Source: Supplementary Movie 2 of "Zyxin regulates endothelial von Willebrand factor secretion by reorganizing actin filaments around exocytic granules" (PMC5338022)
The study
The authors use human umbilical vein endothelial cells (HUVECs) and mice to study how endothelial cells secrete von Willebrand factor from storage granules called Weibel–Palade bodies (WPBs), and test whether the focal adhesion protein zyxin and cortical actin play a part.

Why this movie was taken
It shows WPBs and fine cortical actin together in living HUVECs treated with forskolin, which raises cAMP; no zyxin knockdown is mentioned for this movie. GFP-Lifeact (green) labels actin filaments; mCherry-PSL-lum (magenta), the luminal part of P-selectin, labels WPBs. Single panel, two-colour high-NA TIRF-SIM (about 84 nm resolution), showing only a thin layer near the plasma membrane. Frames are 3 s apart; the printed clock runs from 00:00 to 08:06 (min:s). Methods say imaging began 5 min after stimulation, so 00:00 is probably not the moment of forskolin addition. The caption gives 137 frames but the file has 163; the reason is unclear. Scale bar 1 µm. Arrows, where present, were added by the authors.

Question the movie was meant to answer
How do WPBs and nearby actin filaments behave, separately and relative to each other, after stimulation?

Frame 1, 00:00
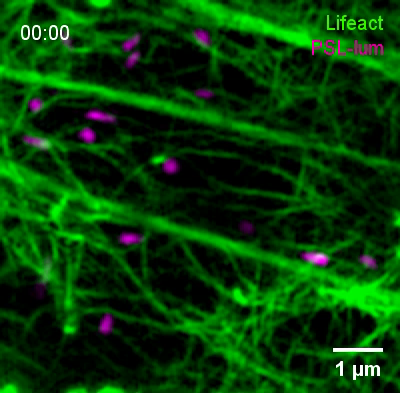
Endothelial cells pack von Willebrand factor as coiled tubules into Weibel–Palade bodies and release it by exocytosis to capture platelets. Forskolin activates adenylyl cyclase, and the resulting cAMP promotes this secretion through PKA and Epac. In other work, cortical actin plays two roles. It restrains WPBs beneath the membrane through Rab27a and MyRIP, which binds actin directly as well as through myosin Va (PMC4760305). Actomyosin assembled around a fused granule can also help expel its contents, and forskolin recruits such rings strongly (PMC6166140). The movie asks which behaviours appear here. Because PSL-lum sits in the granule lumen, fusion should release it and abruptly dim a WPB, although a granule leaving the thin TIRF layer would also fade; in PMA-treated HUVECs, vWF itself left about 20 s after PSL-lum (PMC13200706).

The cell is already stimulated, probably for about five minutes, yet roughly fifteen WPBs still hold their cargo near the membrane. Most are short rods or round bodies about 0.3–0.6 µm long; some round ones may be rods seen end-on. Thick, roughly parallel stress fibres cross the cortex, with a finer filament mesh between them where most WPBs lie. A few WPBs overlap Lifeact signal, and one round WPB abuts a small dense actin patch. That could be a tether, early assembly at a release site, or chance proximity; no granule wears a clear actin ring, and one frame cannot show fusion.

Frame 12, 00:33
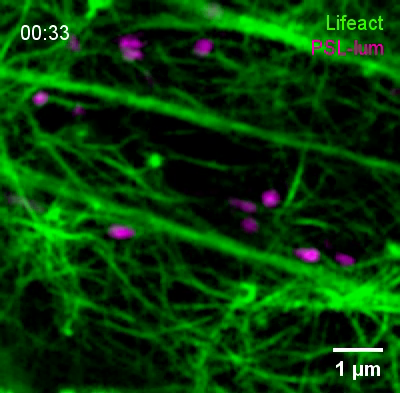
The WPBs behave as mobile cargo rather than a uniformly anchored pool. The round granule beside the dense actin patch travels about 2 µm in 33 s, fairly steadily and roughly parallel to the stress fibres, through cortex with sparse Lifeact. The patch stays behind and rounds up, so it was probably a chance neighbour. Steady travel there suggests a motor on unlabelled microtubules, though cortical flow or dim actin tracks remain possible. In contrast, a bright rod beside the lower stress fibre appears to shuttle about 1 µm out and back, while others mostly pivot in place, as loosely tethered granules might.

The stress fibres hold steady while the finer mesh remodels within seconds. A dense actin structure below the lower fibre opens into a roughly 0.4 µm ring, then a hook, but holds no PSL-lum, so it cannot be assigned to a fused WPB. Several WPBs disappear, including a filament-associated rod between 00:21 and 00:27, without a clear actin ring; fusion and departure from the TIRF layer both remain possible.

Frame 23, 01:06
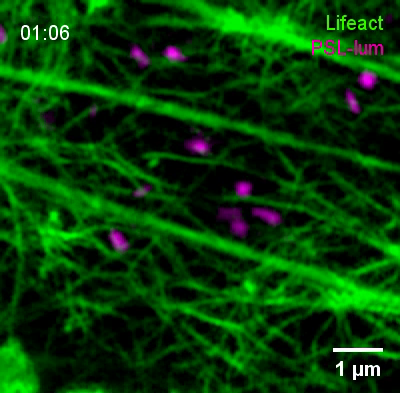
The free actin rings now look like short-lived structures that close and collapse. The hook below the lower stress fibre re-forms a ring by 00:39, persists until 00:54, then shrinks to a compact spot by 01:00. The round patch left behind earlier also disperses by 00:45. With no PSL-lum in either, these could be compressing emptied granules or remodelling around endocytic membrane.

WPBs mix rapid runs with dwelling. The bright rod at the lower fibre again travels about 1 µm and back, its return taking roughly 3 s, which favours a motor over diffusion. In the upper group, one of three WPBs nears the middle stress fibre at 01:00, and one appears beyond it at 01:06. If they are the same granule, the bundle is no barrier.

The bright rod is gone from its position by 01:00, while a dimmer rod appears nearer the central cluster. The round WPB at the left fades over several seconds. Neither recruits an actin ring, so departure into the cytoplasm is at least as likely as fusion.

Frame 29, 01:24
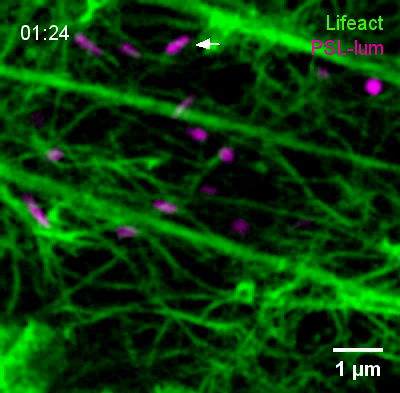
WPBs now show both tethered and free behaviour. A rod about 0.7 µm long arrives at 01:12 beside the actin-rich node below the lower stress fibre, then swings for 12 s while its lower end stays near the node and overlaps Lifeact. That suggests attachment at one end, perhaps through MyRIP–myosin Va, which this movie does not label. A shorter rod by the same fibre swings by close to a right angle with little travel. Another WPB reaches the middle stress fibre by 01:18 and emerges across it by 01:24, strengthening the view that the bundle is no barrier; the granule may pass over its cytoplasmic face.

The actin ring reopens at its earlier site by 01:15 and persists, still without PSL-lum. My "close and collapse" reading was too simple: repeated assembly fits remodelling around persistent membrane better than one expulsion.

The central cluster disperses or dims gradually, favouring departure. The arrowed WPB turns by 01:15, then holds its angle, bright and without an actin ring, so it has not visibly released cargo.

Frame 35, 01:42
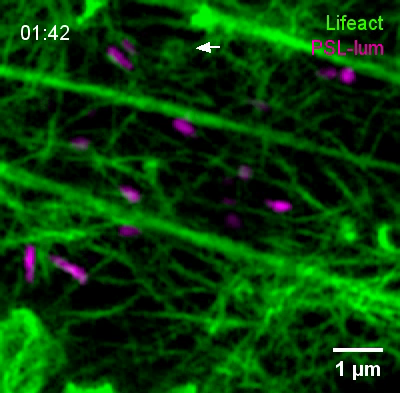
The arrowed WPB has probably fused and released its PSL-lum. It swings between 01:24 and 01:30 and shortens from about 0.54 to 0.41 µm by 01:33 without widening, then loses about 85% of its signal in one 3 s step and the rest by 01:39. The shortening could be tilt, so the evidence for fusion is the abrupt loss and what follows. Lifeact at the site more than doubles by 01:39 as a patch, and by 01:42 it outlines a ring about 0.5 µm across. No actin ring precedes the loss. In other endothelial work PSL-lum is lost at fusion, actin and myosin then assemble on the granule, and vWF is expelled about 20 s later (PMC13200706), so vWF, unlabelled here, may still be inside. Departure from the TIRF layer would not by itself explain the actin.

The rod at the actin node swings away and breaks contact by about 01:33. The node thins only afterwards, by 01:42, so the tether, if it was one, was reversible and did not need the node to disassemble first. What is probably the same rod, now free, then runs about 1.2 µm between 01:39 and 01:42, while a second rod rises only about 0.6 µm from near the dense actin patch. The cargo-free ring below the lower stress fibre opens and disperses.

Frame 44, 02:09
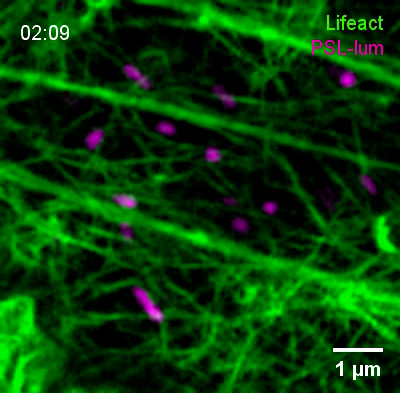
Two more WPBs probably fuse, and at one of them an actin arc forms around the site straight afterwards. In the upper group, a short WPB beside a longer rod is bright at 02:03, a dimmer round body at 02:06, and holds only about a tenth of its PSL-lum at 02:09, when a Lifeact arc about 0.5 µm across encloses the residue. The rod near the dense actin patch foreshortens by 01:51 but is long again at 01:54, so that shortening was probably tilt. By 02:00 it is a sphere about 0.35 µm across, and by 02:03 almost nothing remains. Lifeact around that site more than doubles by 02:09, but as curved strands of a broad mesh, so recruitment and mesh remodelling cannot be separated; departure from the TIRF layer is still possible.

At the arrowed site, the Lifeact ring stays recognisable until about 01:48 and has dispersed by 01:57. Assembly just after cargo loss, lasting some 10–15 s, fits a transient post-fusion coat, though contraction is not shown.

The long rod that left the actin node runs about 1.5 µm by 01:48, then pivots among thin filaments. By 02:09 one end overlaps a filament, again suggesting transport followed by loose capture.

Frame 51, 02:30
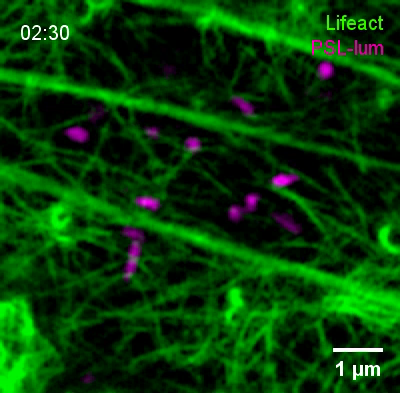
The WPBs are mainly being moved and captured in this interval, and none shows a convincing new fusion. A rod near the right edge runs about 1.5 µm leftward by 02:15, brightens, then stays at the end of a thin actin filament through 02:30, which fits motor delivery followed by actin tethering. Another covers about 1 µm along the upper stress fibre between 02:24 and 02:27, then leaves. The long rod below the lower fibre swings through large angles within 3 s yet remains local, so it is probably held loosely by the mesh. A rod reaching the middle fibre fades gradually over it, favouring departure from the TIRF layer.

In the upper group, the actin arc over the emptied site persists to 02:15 and has gone by 02:24, leaving a few faint PSL-lum specks, so it was as brief as the coat at the first arrowed site.

Actin also forms cargo-free structures: a roughly 0.3 µm ring appears at 02:15, is a compact spot at 02:18 and is gone by 02:24, while a denser body and another ring build below the lower fibre and persist. No visible PSL-lum loss precedes these, so they may be endocytic or sit on granules emptied earlier, and curved actin alone cannot identify fusion.

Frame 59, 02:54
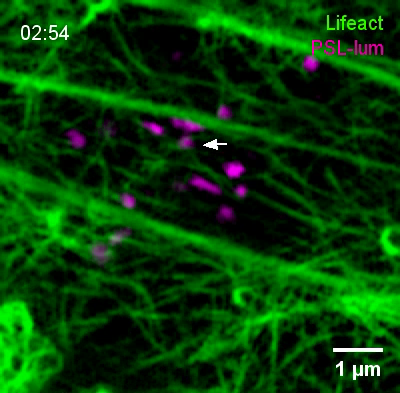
A WPB below the lower stress fibre now changes shape as a fusing granule would, and Lifeact gathers on it while its cargo is still inside. The long rod already overlaps thin filaments by 02:39, then gives way between 02:42 and 02:45 to a round body about 0.43 µm across. By 02:51 a Lifeact ring of about the same width outlines it with PSL-lum undiminished; by 02:54 the ring has weakened and the body has dimmed but not emptied. In other work, fusing WPBs collapse from rod to sphere and swell, and can keep cargo after transient fusion (PMC4169479), so this fits a narrow or short-lived pore, but an upturned rod lying over mesh would look similar. The newly arrowed WPB below the middle fibre also dims with some Lifeact overlap, still holding PSL-lum.

The rod I described as captured by a thin filament leaves by 02:39, so that capture was brief. Another enters from the right by 02:42 and runs about 2 µm inward between 02:45 and 02:51, probably motor-driven. Below the lower fibre, the dense actin body opens into a hook, while the ring further left collapses into a node by 02:54, both without PSL-lum.

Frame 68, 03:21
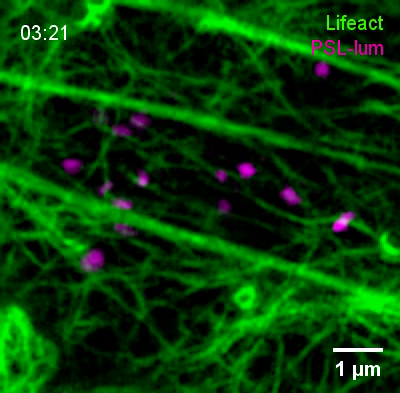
The arrowed WPB gives the clearest case so far of actin assembling around a probably fused granule. It loses about 95% of its PSL-lum in one 3 s step between 02:57 and 03:00, when a trace remains within a thin, incomplete Lifeact ring. A distinct ring about 0.6 µm across encloses that spot at 03:03, becomes smaller and less regular by 03:06, and is no longer recognisable by 03:12. A second WPB, on the upper side of the middle stress fibre, shrinks to a compact body at 03:12 and is gone by 03:15; a Lifeact ring of 0.3–0.4 µm occupies that place at 03:18 and 03:21. In both, the complete ring follows the cargo loss. Actomyosin could be squeezing out vWF, or helping collapse or retrieve the membrane; neither vWF nor myosin is visible.

The round body below the lower fibre regains PSL-lum by 03:03 and swells to about 0.5 µm, keeping its cargo through 03:21. Its brief Lifeact coat therefore did not lead to full release, as may happen if a pore stays narrow or reseals. The cargo-free hook nearby closes into a dense ring that outlasts the arrowed one. Toward the right, a WPB lies on a thin filament at 03:18 and pivots across it by 03:21, suggesting loose attachment.

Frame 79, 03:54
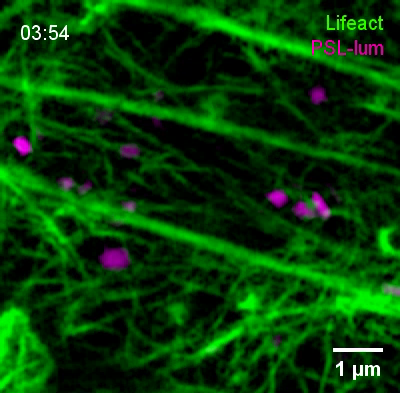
Retention by cortical actin now looks stronger, because the WPB on the thin filament near the right stays attached throughout while still turning freely. It swings upright, lies along the filament by 03:36, then steepens again, always with part of the rod overlapping Lifeact. That resembles a pivoting tether, possibly through MyRIP, which this movie does not label. Two neighbouring WPBs drift toward it, one by about 0.9 µm, mostly after 03:33. That is far slower than the earlier runs, so cortical flow or a shared actin link is plausible.

No new fusion is convincing. The ring above the middle fibre is still clear at 03:24 and breaks up by about 03:33, so it lasted roughly 10–15 s after its WPB emptied. A dim central WPB is lost between 03:36 and 03:42 without an actin ring. Near the upper fibre, another is absent by 03:33, and a similar one appears close by at 03:42; if it is the same granule, disappearance can be reversible movement in depth. The round body below the lower fibre keeps its PSL-lum while moving off its actin contact, so actin contact alone does not empty it.

The cargo-free ring opens into a crescent, then condenses to a spot by 03:54, while the crescent at the right edge persists.

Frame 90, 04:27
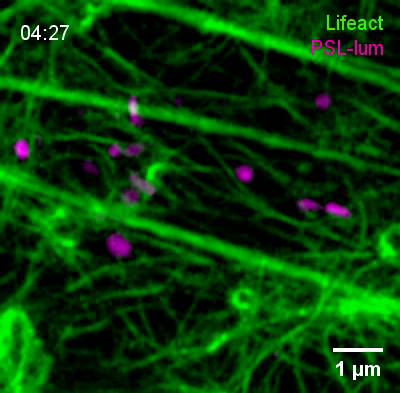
A second WPB seems to collapse, gain a brief actin coat and keep its cargo. Beside the lower stress fibre, a compact, bright body at 03:54 spreads by 04:00 into a dimmer disc about 0.4 µm across. Lifeact there more than doubles by 04:03 and covers it until about 04:15, while PSL-lum dips at 04:06, then recovers. Like the round body below the fibre, it may have fused transiently through a narrow pore, or risen closer to the membrane within dense mesh.

Stress fibres may be guiding another WPB. A rod about 1 µm long enters from the right by 04:06, lying along the thick end of the lower fibre, then withdraws along the same line and is gone by 04:21. A microtubule running beside the bundle could equally provide this track.

The link I proposed within the right-hand WPB group weakens. The round WPB moves about 0.8 µm away, while a dimmer granule shifts toward it and then back to the rod. That rod has little filament overlap by 04:27, so any tether was reversible.

Among the central WPBs, diffuse Lifeact gathers by 04:12, curls by 04:21 and forms a bright hook by 04:27 without a clear preceding fusion. Below the lower fibre, the condensed spot opens into a cup by 04:06 and a ring of about 0.4 µm by 04:27, again suggesting repeated assembly at a lasting site. The round WPB nearby keeps its cargo.

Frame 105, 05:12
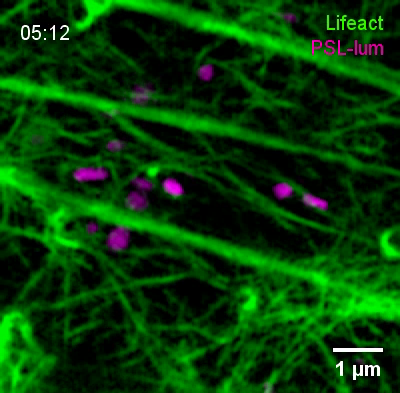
Contact between a WPB and dense actin looks reversible and does not by itself trigger release. A bright WPB is against the central hook by 04:36, overlaps its Lifeact most at 04:48, and is clear of it by 05:06 with its PSL-lum intact, while the hook shrinks to a spot. This was perhaps transient capture.

The best candidate for fusion is the WPB at the far left. Full until 05:03, it is rounder and down to about 60% of its PSL-lum at 05:06 and about 15% at 05:09, and a faint body stays in place. Lifeact there rises by more than half over the same 6 s and remains diffuse, never forming a clear ring. Actin gathering where the granule dims favours fusion, but movement in depth is not excluded: a dim central rod brightens by 05:12 near the membrane, and one crossing the middle fibre is gone by 04:42.

The round WPB between the upper and middle fibres travels about 2.4 µm unevenly, fastest between 04:42 and 04:48, suggesting motor-driven runs interrupted by holding. Below the lower fibre, the cargo-free ring thickens, fills in by 04:48, then reopens as a hook, again at the same site.

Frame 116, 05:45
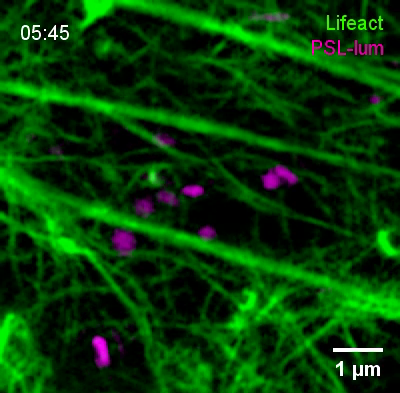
The cell again shows that a WPB can lose almost all its PSL-lum signal without secreting. Near the right, the rod closes up against its round neighbour by 05:18, nearly vanishes at 05:33, then a similar bright rod sits beside that neighbour at 05:36. If it is the same granule, it left the thin TIRF layer and returned, which weakens any fusion call based on dimming alone. The bright rod left of the central cluster steepens by 05:30, overlaps Lifeact, then fades by 05:45 without rounding or an actin ring, so departure is likelier there too.

Transport remains fast: a narrow WPB about 1.5 µm long comes up to the cargo-free ring by 05:33, then passes it and reaches the lower stress fibre by 05:36, about 1.7 µm in 3 s, dimming as it goes; it is gone by 05:39. Such a run suggests a motor, and motion during exposure may have stretched the rod. The ring was already closed by 05:18, before this approach, and later reopens as a hook, so the contact was probably incidental. Another WPB contacts the central actin spot at 05:24–05:33, then leaves with its cargo, again fitting brief capture.

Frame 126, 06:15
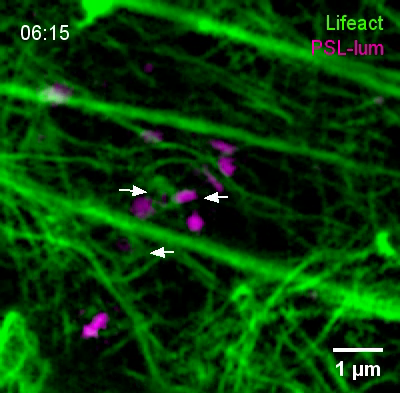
The round WPB below the lower stress fibre has probably released its PSL-lum at last, in the sharpest cargo loss of this interval. It is still about 0.5 µm wide and nearly full at 06:03, its lower edge overlapping Lifeact; about a third of its signal remains at 06:06 and an eighth at 06:09, and a small dim body persists to 06:15. It can be followed back to the body that replaced a rod near 02:45, so if that collapse marked fusion, the pore was too narrow or resealed too soon to empty it. Partial withdrawal from the membrane is also possible now. No actin ring forms there in this interval.

The arrowed central WPB fluctuates, then loses most of its PSL-lum between 06:06 and 06:12. The nearby actin hook spreads over the same seconds, and at 06:15 Lifeact closes into a ring about 0.4–0.5 µm across around the residue. As at the earlier arrowed sites, the ring comes after the loss. The newly arrowed rod overlaps Lifeact at one end but remains full.

The right-hand pair separates, rejoins and moves about 1 µm inward, suggesting intermittent association. Another WPB travels over 1 µm to the middle fibre after 06:06.

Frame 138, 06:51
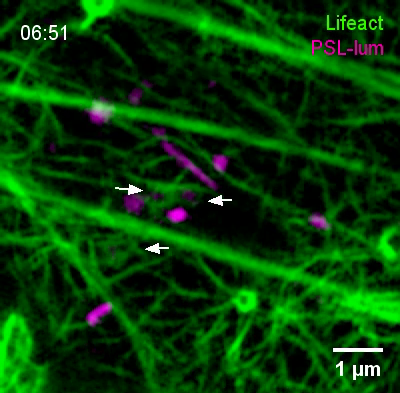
The arrowed rod that was still full at 06:15 has probably fused, with actin enclosing it as cargo leaves. It rounds up by 06:27 under increasing Lifeact overlap. By 06:30 about half its PSL-lum is gone and a Lifeact loop surrounds it; by 06:39 only about a quarter remains, as fragments. Lifeact at the site rises more than threefold between 06:24 and 06:33. Actin could be compressing the granule or stabilising its membrane, and brief withdrawal from the TIRF layer remains possible. At the neighbouring central arrow, the small residue also stays within actin, which outlines it as a ring again at 06:51.

Below the lower stress fibre, the residue of the earlier loss stays in place, breaks up by 06:33 and is barely detectable by 06:51, while the Lifeact mesh around it brightens by about half from 06:36 onward. This suggests that the granule is still at the membrane and that actin is beginning to gather on it.

The thin central WPB extends from a short segment to about 1.5 µm while its lower end moves little; a tilted rod probably swung flat against the membrane. Another creeps roughly 1 µm along the middle fibre, fastest between 06:21 and 06:33. The cargo-free hook closes into a ring by 06:33 and persists.

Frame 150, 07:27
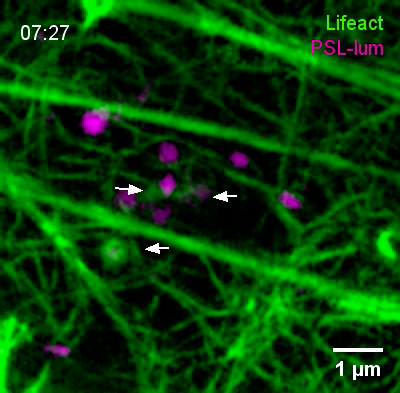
Actin now coats all three arrowed granules, and at two of them the retained PSL-lum reappears and spreads as the coat fades. At 07:12 paired Lifeact rings, each about 0.5 µm across, enclose the residues at the two central arrows. At the right-hand one, PSL-lum rises about threefold between 07:09 and 07:15 and spreads into a ragged cloud while Lifeact thins by 07:24. At the left-hand one, Lifeact falls after 07:18 and PSL-lum fragments appear beside it at 07:21. Below the lower stress fibre, the slowly brightening Lifeact condenses by 07:24–07:27 into a rounded coat about 0.6 µm across, around a remnant that is itself brightening. These coats mature 40–80 s after the main PSL-lum loss, so they cannot drive that loss, but they precede the spreading. In this study's vWF–Lifeact recording, a coat likewise forms on a collapsed granule before vWF bursts out, so expulsion of retained cargo is the likeliest reading.

The thin central WPB shortens and thickens by 07:09, then is round at 07:12, and about 40% of its PSL-lum remains by 07:18. Collapse within 3 s with partial loss fits fusion, though turning end-on is possible.

The long-lived cargo-free ring finally thins, opens and breaks up. A transient actin patch beside the right-hand WPB disappears by 07:21, and that granule moves inward with its cargo intact.

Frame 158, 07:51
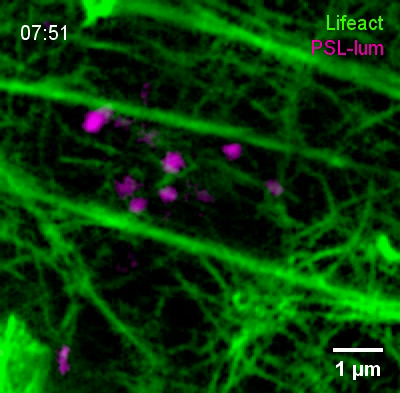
The actin coat below the lower stress fibre disassembles within seconds, and the residual cargo bursts out of it. Between 07:27 and 07:30 Lifeact there falls by almost half while the PSL-lum signal doubles and breaks into fragments offset to one side; faint specks persist to 07:51. A coat that tightens, then gives way as cargo spreads, fits actomyosin squeezing out retained material, which may then cling outside the cell; the brightening is hard to explain by membrane retrieval alone. In this study's recording of vWF with PSL-lum, PSL-lum scatters in the same frame that vWF bursts out, so vWF probably left here too, though neither it nor myosin is labelled. At the two central arrows, scattered PSL-lum persists without renewed actin, so it clears slowly once released.

The thin central WPB, round since 07:12, still holds part of its cargo, so collapse to a sphere does not by itself mean complete release. The lower-left rod foreshortens at 07:36, then swings nearly upright with its upper end near a thin filament, suggesting loose capture. Dense actin beside it spreads inward by 07:48 without visible cargo loss. A cargo-free ring re-forms by 07:51 at the recurrent site below the lower stress fibre.

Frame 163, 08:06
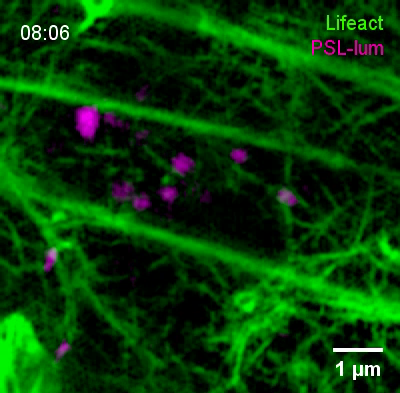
Secretion here remains sporadic: the movie ends, probably about 13 min after forskolin, with no new fusion and about nine WPBs still full near the membrane. Arrivals partly replace losses. One WPB appears below the left end of the lower stress fibre at 07:57, stays nearly still until 08:03, then swings steeply by 08:06, its upper end overlapping Lifeact at a filament junction where small actin nodes have just formed. This may be loose capture after delivery.

The bright WPB under the middle fibre pivots from lying along it to pointing away between 07:57 and 08:00, leaving its pale Lifeact-overlapping end, yet stays bright; contact again ends without release. The faint fragments beside it are probably separate material.

The last specks below the lower fibre almost vanish and the remnant at the right-hand central arrow dims further, consistent with slow clearance. The cargo-free ring enlarges to about 0.45 µm, so actin rings alone still cannot identify fusion.

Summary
Endothelial cells store vWF in WPBs and release it by exocytosis; forskolin promotes this through cAMP. Over eight minutes, this HUVEC's stress fibres kept their layout while the finer cortical mesh remodelled within seconds. WPBs alternated fast runs of 1–2 µm, probably motor-driven on unlabelled microtubules, with pauses in which they pivoted, often with one end on a filament (01:12–01:24; 03:18–03:54). Most such contacts ended with the cargo intact, which fits loose, reversible tethering.

Secretion was sporadic. I count about nine probable fusions, with sharp PSL-lum loss near 01:36, 02:03, 02:06–02:09, 03:00, 03:15, 05:06–05:09, 06:06, 06:06–06:12 and 06:30; those at 02:03 and 05:06 are the least certain. Withdrawal from the TIRF layer cannot be fully excluded, since a WPB seemed to vanish at 05:33 and return at 05:36. Lifeact usually formed a ring, arc or loop at the site, mostly within about 10 s of the loss. Two patterns appear. Some granules emptied in one or two frames and wore a ring for about 10–15 s (01:39–01:48, 02:09–02:15, 03:00–03:09, 03:18–03:24). The three arrowed late ones kept a residue, gained a mature coat 40–80 s later (07:12–07:27), and then scattered it. About nine WPBs remained full at 08:06.

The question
Largely answered for order, not for mechanism. WPBs run, pivot and dwell (00:33, 01:12–01:24, 02:45–02:51), while fine actin continually rebuilds between steadier bundles. WPBs touch filaments and dense actin, then leave with their cargo (04:36–05:06, 07:57–08:00), so contact alone does not trigger release. Actin assembles around a WPB after or during PSL-lum loss rather than before it, most clearly at 02:57–03:06. At the three late sites the coat precedes the spread of residual PSL-lum (07:12–07:15, 07:18–07:21, 07:27–07:30). In PMA-treated HUVECs, PSL-lum is lost at fusion and vWF follows about 20 s later as the actin coat contracts (PMC13200706), so these coats probably help expel vWF. No pore, vWF or myosin marker proves this here, and no unstimulated control shows what forskolin changed.

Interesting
Cargo-free actin rings recur at almost one site below the lower stress fibre, from before 00:33 to 08:06. This could be an endocytic or adhesion-related hotspot. The recurrence is clear, its identity unknown. Clathrin, dynamin or paxillin labelling, with Arp2/3 or formin inhibition, would test it.

Two WPBs became round, wore Lifeact briefly and kept their cargo (02:45–02:54; 04:00–04:15); one held it until 06:03. In other work, transient fusion collapses a WPB to a sphere that retains cargo (PMC4169479), so narrow or resealing pores are plausible, although end-on rods look similar. Confidence is moderate for the shape change, low for the pore. A pH-sensitive luminal reporter with 3D imaging would help.

At the 06:06 site, Lifeact built up over more than a minute, then fell by almost half in 3 s as PSL-lum doubled and scattered at 07:30. I am fairly sure of this order, less of the cause. Myosin II and external vWF labelling, with blebbistatin, could show whether contraction drives it.

